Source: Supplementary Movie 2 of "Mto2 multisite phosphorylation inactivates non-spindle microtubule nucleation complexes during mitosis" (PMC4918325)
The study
In Schizosaccharomyces pombe, cytoplasmic microtubule nucleation depends on the Mto1/2 complex, which binds the γ-tubulin complex. The authors map phosphorylation sites on Mto2, mutate them to alanine, and test what this does to the complex and to microtubules using microscopy, biochemistry and genetics.

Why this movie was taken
It belongs to the interphase characterisation of the mutants. Living cells express GFP-tubulin (GFP-Atb2, from the nmt81 promoter), shown in inverted contrast, so microtubules are dark. Left column: wild type (mto2+), two examples. Right column: mto2[17A], with 17 serine or threonine codons changed to alanine, two examples. Parts of neighbouring cells show at panel edges. Single microtubules within a bundle are not resolved. Red arrowheads mark events the authors scored as appearance of a new microtubule. Each frame is a maximum projection of 8 spinning-disk confocal sections, 5 s apart; 121 frames would span about 10 min. No clock is printed; the scale bar length is not stated.

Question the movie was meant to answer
Where and how often do new microtubules appear in interphase cells of each genotype, and do the genotypes differ?

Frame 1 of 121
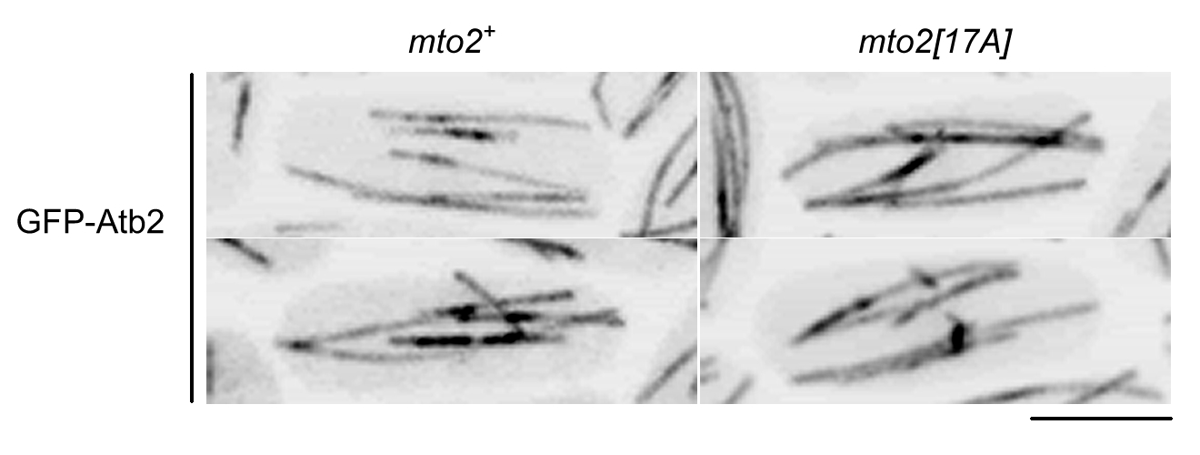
These fission yeast cells are in interphase, each holding a few microtubule bundles along its long axis and no array that looks like a mitotic spindle. From other work, such bundles are antiparallel: minus ends overlap near the nucleus, crosslinked by Ase1, while dynamic plus ends grow toward the cell tips, pause and shrink back. The array helps centre the nucleus and carries polarity factors to the tips. Because microtubules keep being lost, new ones must be made. Mto1/2 supports this by recruiting and activating the γ-tubulin complex at the nuclear envelope, the spindle pole body and along existing microtubules. The experiment asks whether removing 17 potential phosphorylation sites from Mto2 changes where and how often that happens.

GFP-Atb2 reports tubulin in polymer, so darker stretches should contain more microtubules. Both wild-type cells have dark central segments with fainter extensions, as expected for overlap zones with single microtubules emerging; in the lower one, an oblique microtubule crosses the bundles. The mto2[17A] cells also have several long bundles, plus short, dark, oblique elements near mid-cell, possibly young bundles or bundles tilted in depth. Both genotypes therefore maintain an array, but polymer at one instant reflects nucleation, lifetime and bundling together. No appearance event is marked yet, so rates cannot be compared.

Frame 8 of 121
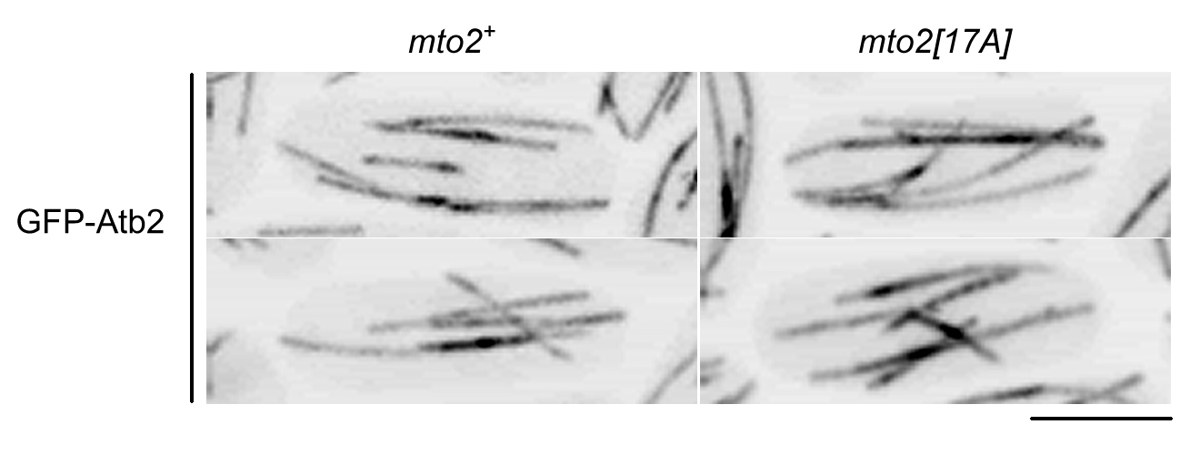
Plus-end growth and shrinkage are remodelling existing bundles in both genotypes, without any scored appearance of a new microtubule. In the upper wild-type cell, the short middle bundle loses its long arm on one side, which shrinks back to the dark central segment while the opposite end lengthens. In the lower wild-type cell, one arm retreats from the cell tip toward mid-cell. These retreats are probably catastrophes; in other work, the crosslinked overlap resists depolymerisation, with CLASP promoting rescue there. The oblique wild-type microtubule grows across the bundles and out the other side, so crossing alone did not align it with them.

In the lower mto2[17A] cell, the compact oblique rod turns and becomes a longer element with thinner arms either side of a dark centre. This favours a bundle previously tilted in depth, with its arms now exposed; growth may contribute, but the extension looks too abrupt for polymerisation alone. Nucleation rates still cannot be compared.

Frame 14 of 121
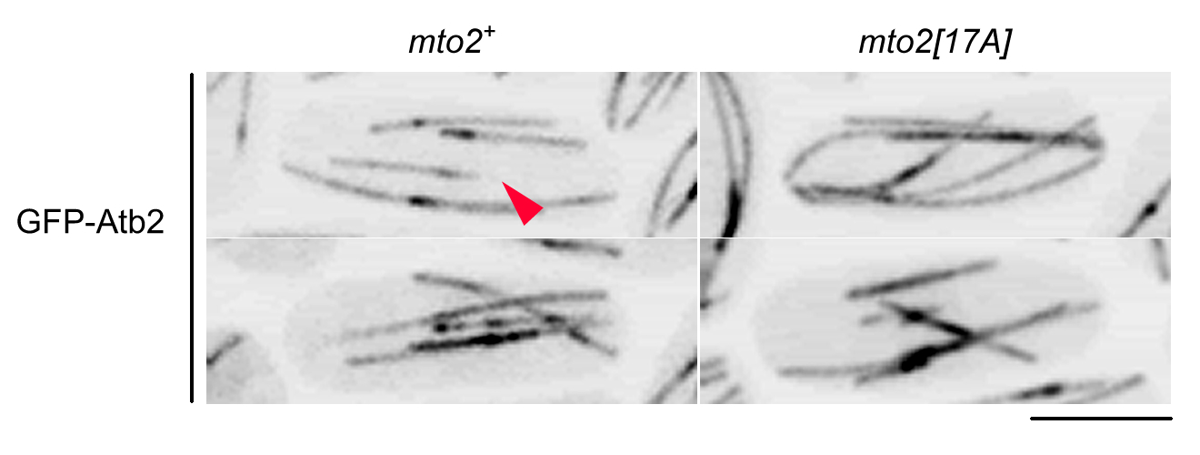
The upper wild-type cell gives the first scored appearance of a new microtubule, on an existing bundle rather than in open cytoplasm. The short middle bundle had ended abruptly at its dark segment. A faint extension now emerges past that end, toward the arrowhead, while the opposite arm also lengthens. Its faintness suggests a single microtubule, probably nucleated by γ-tubulin complexes that Mto1/2 holds on the bundle. Regrowth of a stub hidden in the overlap would look similar, so I rely on the authors' scoring here.

Loss continues alongside this. In the same cell, one arm of the lowest bundle splays into two ends, and the shorter retreats out of view within about 10 s, showing that the arm held at least two microtubules. In the lower mto2[17A] cell, an upper oblique arm and one tip-directed arm shrink away, while the dark central rod persists. Neither mutant cell has a marked event yet, but one event is too few to compare rates.

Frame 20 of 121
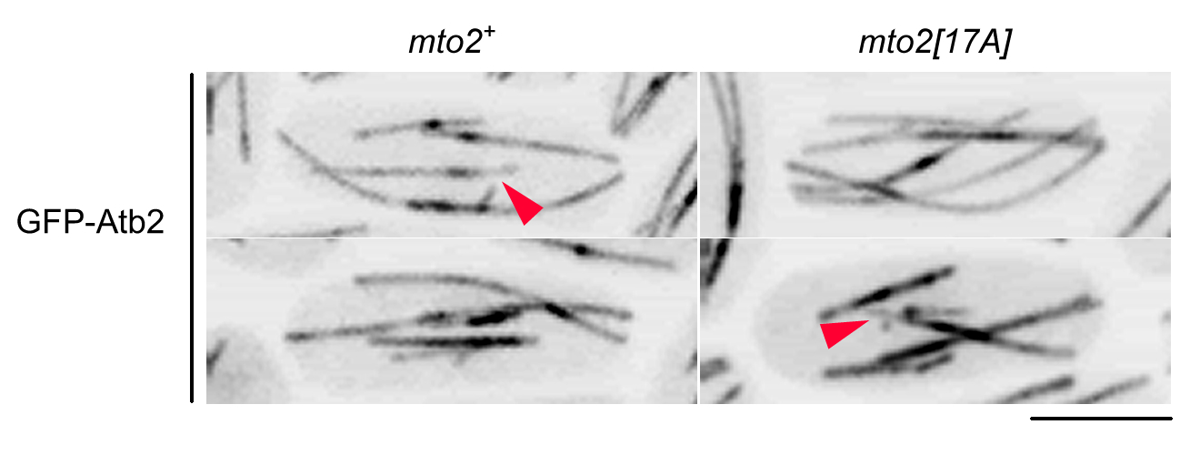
The lower mto2[17A] cell now has its first scored appearance of a new microtubule, so the mutant complex does not abolish such events. A faint fragment lies between the dark end of the oblique bundle and the upper bundle, just beside a faint strand that runs between them. It could have been nucleated on that strand or at the bundle end, or have been released into the cytoplasm; the projection cannot separate these.

In the upper wild-type cell, the marked extension lengthens steadily away from the dark segment, as one polymerising microtubule would. For about 5–10 s its tip looks hooked because a faint speck sits beside it, where the arrowhead points, so the speck rather than the extension may be what the authors marked. Over the last 5–10 s, a short branch also rises steeply from the lowest bundle. It has no arrowhead, and could be new nucleation or a splayed end.

Turnover continues: one arm of the top wild-type bundle shrinks steadily. In the upper mutant cell, a microtubule curled around the tip opens out, probably after its end depolymerised. One marked event per genotype still says nothing about rates.

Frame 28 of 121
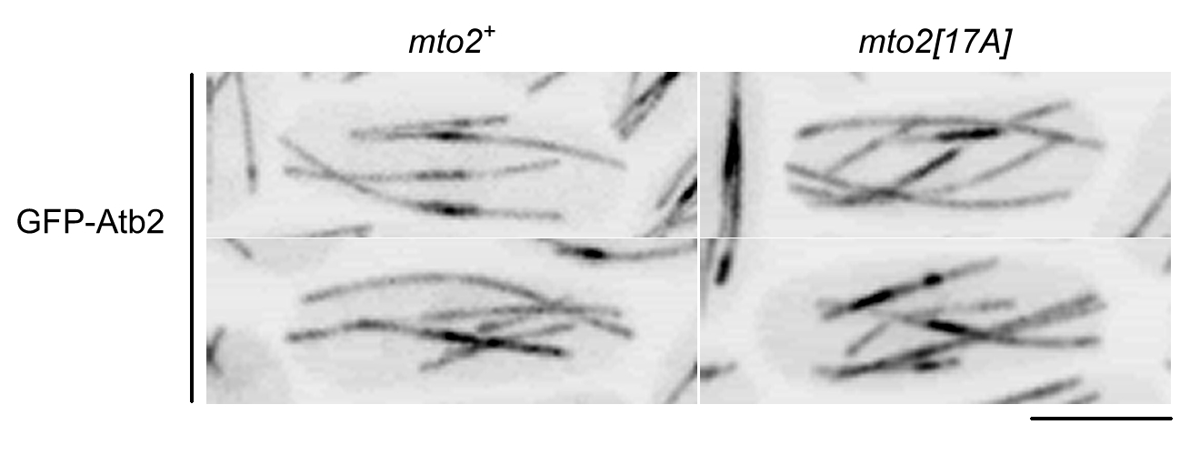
The marked microtubule in the lower mto2[17A] cell has grown from a dot-like fragment into a thin oblique rod over about 40 s. Its faintness and steady lengthening fit a single microtubule polymerising, though I cannot tell whether its minus end is still tied to the faint strand and bundle end beside it.

The marked wild-type extension also keeps growing, with only slight slowing, which supports one plus end elongating. The steep branch on the lowest bundle lies down within about 5 s: the bundle becomes a double strand there, with a blunt end where the branch had stood. Alignment with the bundle is therefore likelier than loss.

In the upper mutant cell, an unmarked stub leaves the upper bundle and lengthens obliquely. Because a faint arm lay there before, splaying or regrowth remains possible.

Loss balances this growth: the lowest wild-type arm retreats from the tip, and the curved mutant microtubule withdraws from its tip. In the lower wild-type cell, bundles pivot into a crossing array, exposing oblique arms without a scored event. The genotypes still cannot be ranked.

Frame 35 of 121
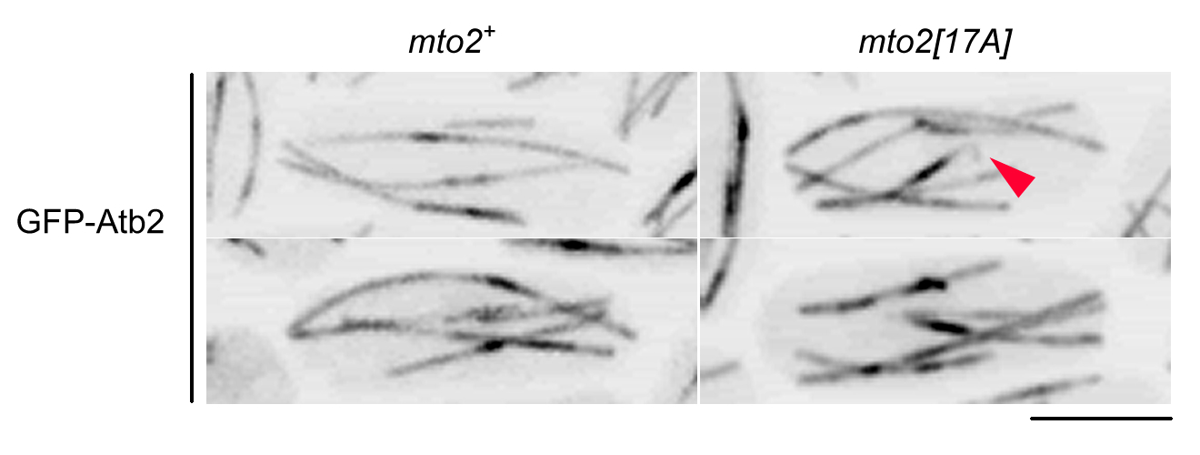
The marked new microtubule in the lower mto2[17A] cell has a short life. It first lengthens toward the lower bundle, then its upper end separates from the nearby bundle end. Its lower, growing end shrinks back, leaving a small fragment that vanishes within about 5 s. Complete loss fits a single microtubule after catastrophe, without a crosslinked overlap to rescue it. It may have been released from its nucleation site, though that is not resolved.

The upper mutant cell gains its first scored appearance: a faint, hooked extension emerges beyond the dark end of the oblique mid-cell bundle, much as in wild type. Bundle-associated nucleation is plausible, but regrowth from a hidden end is not excluded. Below it, two arms directed toward the same cell tip shorten, while the oblique arm that grew from the upper bundle persists.

In the upper wild-type cell, a short microtubule or thin bundle moves off the top overlap, so visible separation need not mean nucleation. Its lowest arm continues shrinking toward the overlap, while the marked extension persists. Events remain too few to compare rates.

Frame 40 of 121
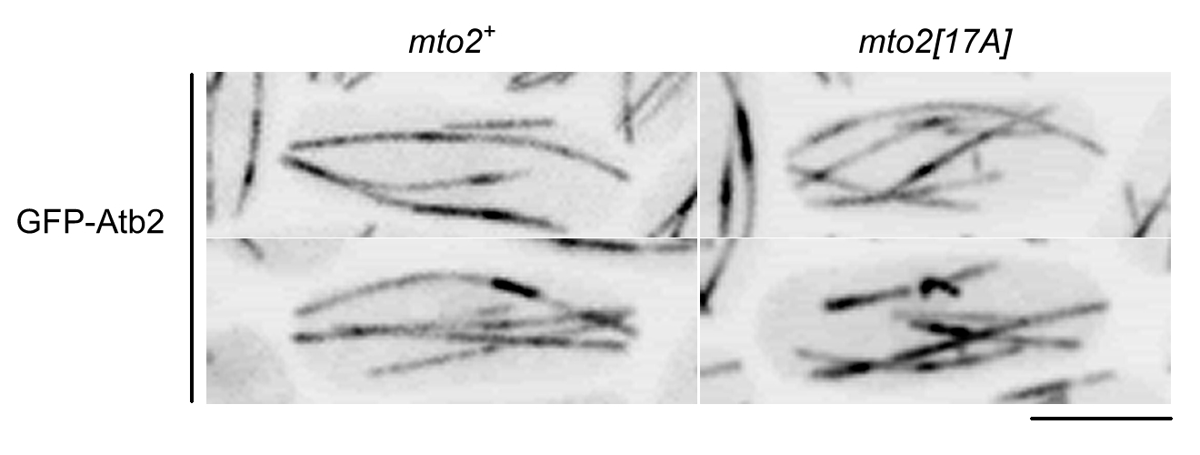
The marked wild-type microtubule has now switched from growth to loss. Having grown out to meet the main bundle above it, it retreats to near the dark segment it emerged from within about 15 s, while that segment persists. In the same cell, the lowest arm, shrinking before, now lengthens steadily. Rescue near the overlap is likely, perhaps by CLASP, which Ase1 recruits to overlaps in other work (PMC4618306), but a second microtubule growing past the stalled end would look the same.

In the upper mto2[17A] cell, the newly marked hook resolves into a short, steep rod reaching the lower arm, out of line with the parent bundle. Whether it remains attached is unclear. The oblique bundle gains a long arm crossing the upper bundle within about 10 s, much faster than the wild-type arm grows. An existing microtubule probably swung into line with it, so this is not evidence of nucleation.

In the lower mutant cell, a dark piece of the upper bundle curls as the tip-directed arm shortens. No further event is scored, so the genotypes remain unranked.

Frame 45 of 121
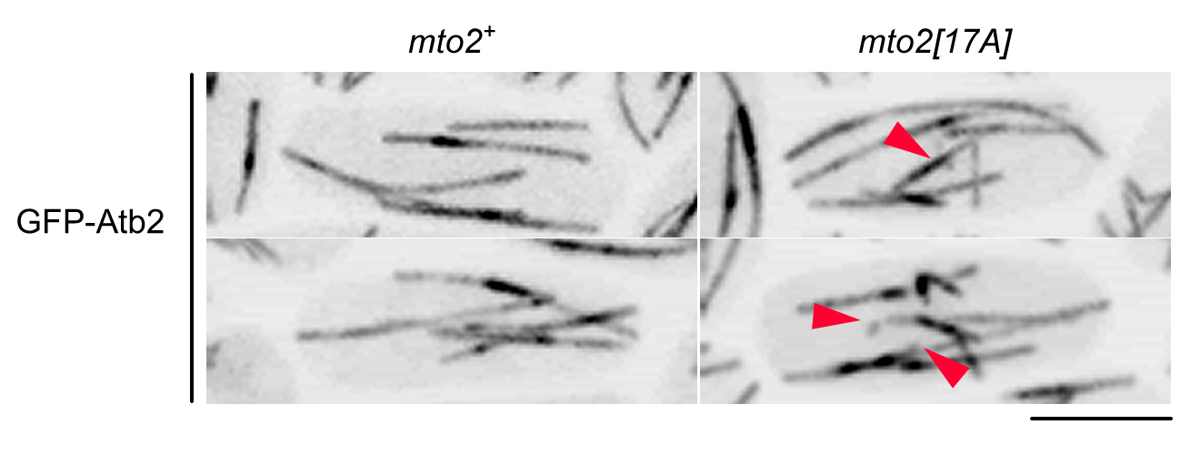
The mto2[17A] cells now gain three newly scored microtubules, marked together about 205 s into the movie, while neither wild-type cell gains one. In the lower mutant cell, one begins as a faint dot in cytoplasm and becomes a short rod within about 10 s. It lies just beyond the end of a faint strand from the oblique bundle, with a small gap, so nucleation in cytoplasm, on the unlabelled nuclear envelope or release from that strand are all possible. Another is a faint projection beside the lower bundle. In the upper cell, a small spur leaves the dark oblique bundle, fitting bundle-associated nucleation. The earlier steep rod elongates at both ends, so growth and tilting may both contribute.

Loss dominates in wild type: the top bundle's arm shrinks from the cell tip most of the way to its dark overlap within about 15 s, and the lower cell's arms also retreat. The mutant oblique bundle loses its crossing arm too. My tally is five mutant events to one wild-type, suggestive of more frequent appearance in the mutant, but still only two cells each.

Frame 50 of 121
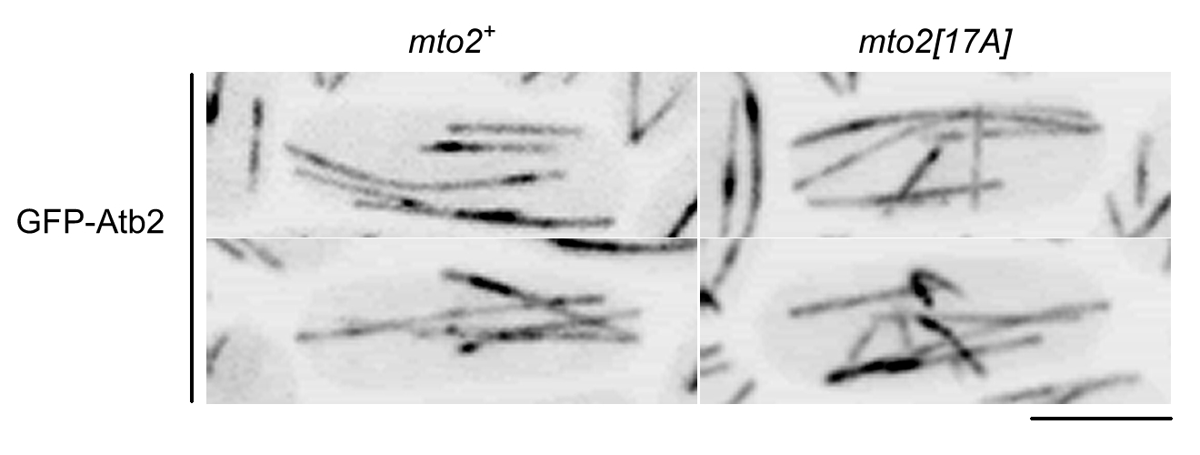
The two newly marked microtubules in the lower mto2[17A] cell both survive their first 25 s. The cytoplasmic dot elongates into an oblique rod reaching the lower bundle, and the faint projection becomes a short, steep rod beside it. Steady lengthening supports real polymerisation, at angles not set by the long bundles. One arm of that lower bundle shrinks back to its dark segment, as expected if crosslinked overlap resists loss. In the upper mutant cell, the steep rod extends across the upper bundles, while the newest spur cannot be separated from the shortened oblique bundle.

In wild type, remodelling uses existing polymer: the second bundle of the upper cell loses length from both arms, and the top bundle of the lower cell loses one. Other wild-type arms lengthen, including one end of the third bundle in the upper cell, which carried the first marked extension. A second long strand separates beside an upper-cell arm within seconds, too abruptly for growth alone, so splaying is likely. With no further events scored, the tally stays at five to one.

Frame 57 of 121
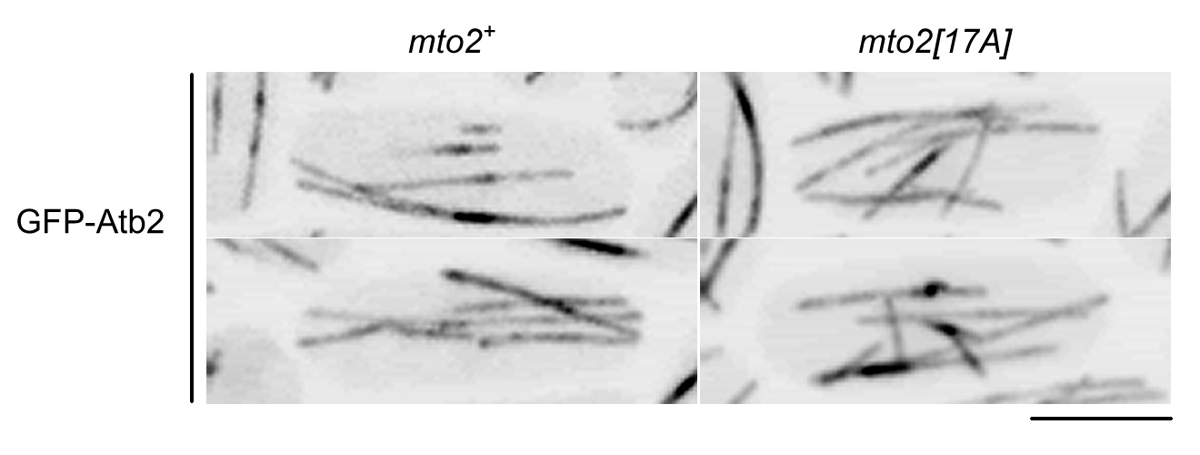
Wild-type remodelling over these 35 s is mostly plus-end loss from existing bundles, with no newly scored microtubule in either genotype. In the upper wild-type cell, the thin top bundle shortens to a stub and the second loses one arm back to its dark segment while sending a faint arm the other way. In the bundle below, one arm withdraws from the cell tip as the other slowly lengthens. Its dark segment shifts as a unit toward the withdrawing side, so the overlap moves within the cell, perhaps pushed or slid by the microtubules it holds, rather than being eroded from one end.

In the lower mto2[17A] cell, the steep marked rod lengthens past the long strand above it, whereas the marked oblique rod shortens or swings toward the lower bundle; projection cannot separate these. The curled upper bundle opens into a dark spot with a straight arm within about 10 s, suggesting reorientation. In the upper mutant cell, the steep rod pivots and oblique strands fan out, too ambiguous to count as nucleation. The tally stays at five to one.

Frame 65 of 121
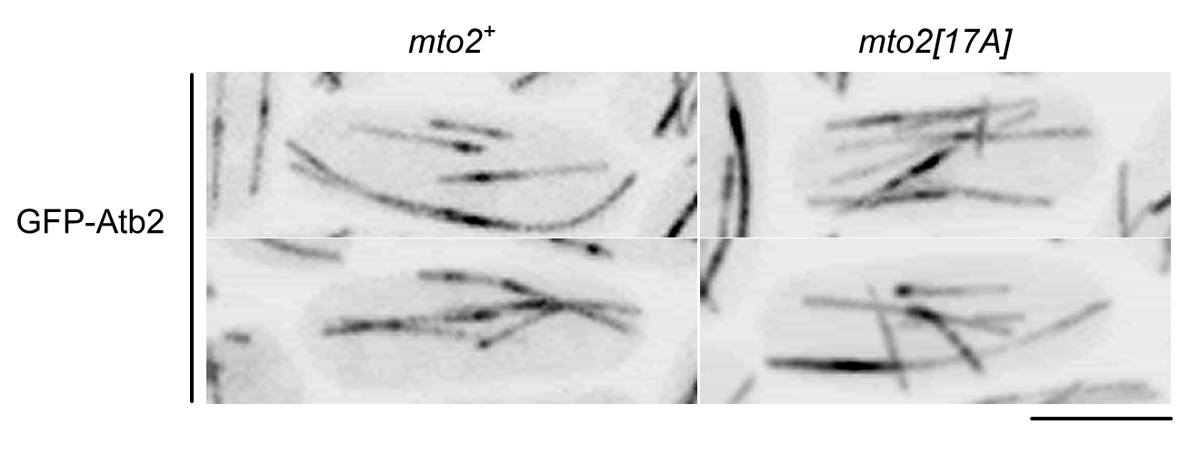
The steep marked microtubules in the two mto2[17A] cells now have opposite fates. In the lower cell, the steep rod lengthens until it crosses the lowest bundle and projects beyond it, staying steep and distinct rather than zippering along it. In the upper cell, the rod still reaches the lower bundle for about 25 s, then loses its lower part within 10–15 s, fitting catastrophe of that end. The marked oblique rod in the lower cell is no longer separate; it either depolymerised or joined the lowest bundle. That bundle now lies in line with the long tip-directed strand, more likely by swinging than new growth.

In the upper wild-type cell, the lowest bundle's arm keeps growing after nearing the tip and bends along the curved end, as a confined polymerising microtubule would. The bundle above loses one arm to its overlap while its other arm lengthens. Lower wild-type bundles pivot and cross again, and one arm retreats. With no new arrowheads, the tally remains five to one.

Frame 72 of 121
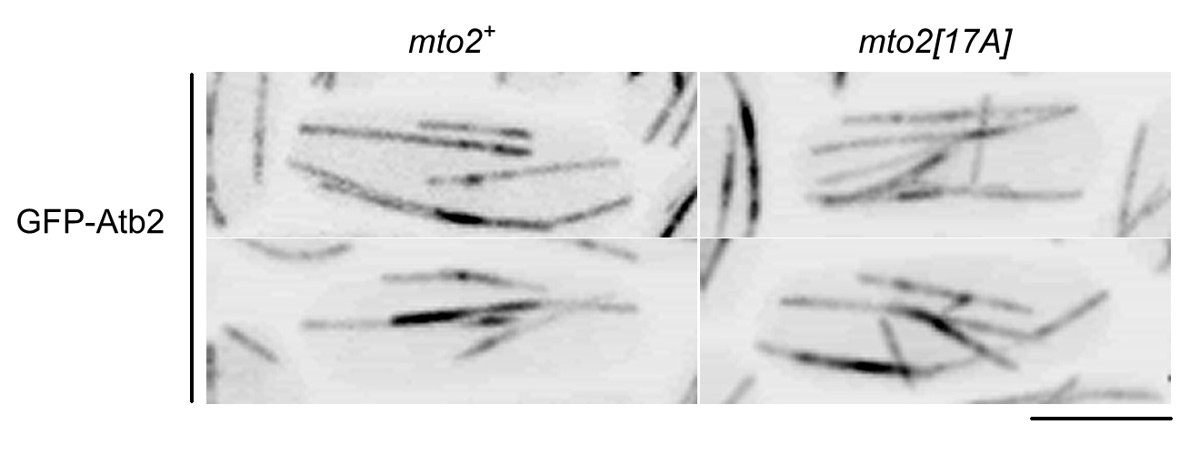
Existing microtubules switch between loss and regrowth in both genotypes, without a newly scored one. In the upper wild-type cell, the second bundle rebuilds the long arm it had lost earlier, reaching near the cell tip. Its dark segment and opposite end move together away from that tip over the same 30 s, so this end shifts rather than clearly growing. The whole overlap relocates, perhaps by sliding of its crosslinked microtubules. The lowest bundle's curved arm withdraws from the cell end. In the lower wild-type cell, dense polymer recedes from one arm toward mid-cell while a faint arm persists, suggesting one microtubule shrinking beside a survivor. Pivoting also brings strands together, so the darker central segment need not mean more tubulin was polymerised.

In the upper mto2[17A] cell, the steep rod regrows toward the lower bundle over about 35 s, so its earlier loss was reversed, probably by rescue. In the lower one, the steep rod loses its upper part within about 5–10 s while its lower end stays put, fitting catastrophe. The dark spot above opens into a two-armed bundle, supporting reorientation. The tally stays at five to one.

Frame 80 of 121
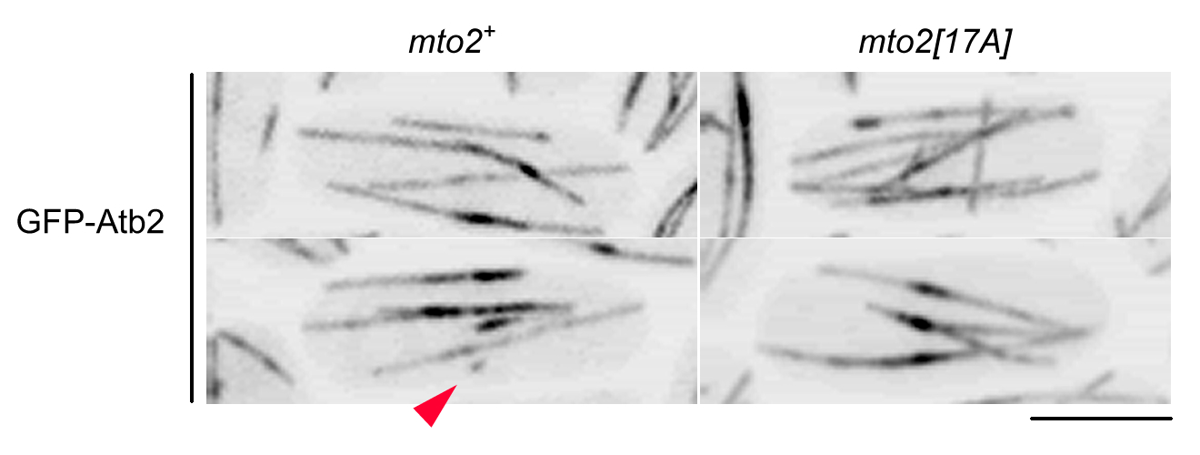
The lower wild-type cell now has its first scored new microtubule, bringing my tally to five mutant events against two wild-type. A small dot appears on or beside the faint oblique microtubule near mid-cell, then lies just clear of it, still barely longer than a dot 20 s after being marked. Mto1/2 on that microtubule probably nucleated it, although nucleation nearby or a released fragment is possible. Around it, the dense central bundle resolves into several dark segments, more likely by pivoting than by making new polymer.

In the lower mto2[17A] cell, the steep marked rod finishes shrinking: it becomes a stub on the lowest bundle within about 15 s, then vanishes. Crossing that bundle evidently did not stabilise it. The middle bundle's tip-directed arm also retreats to its dark overlap, which persists, and a thin arm then re-emerges, fitting rescue. In the upper mutant cell, a short unmarked branch separates from the oblique bundle; splaying is as likely as nucleation.

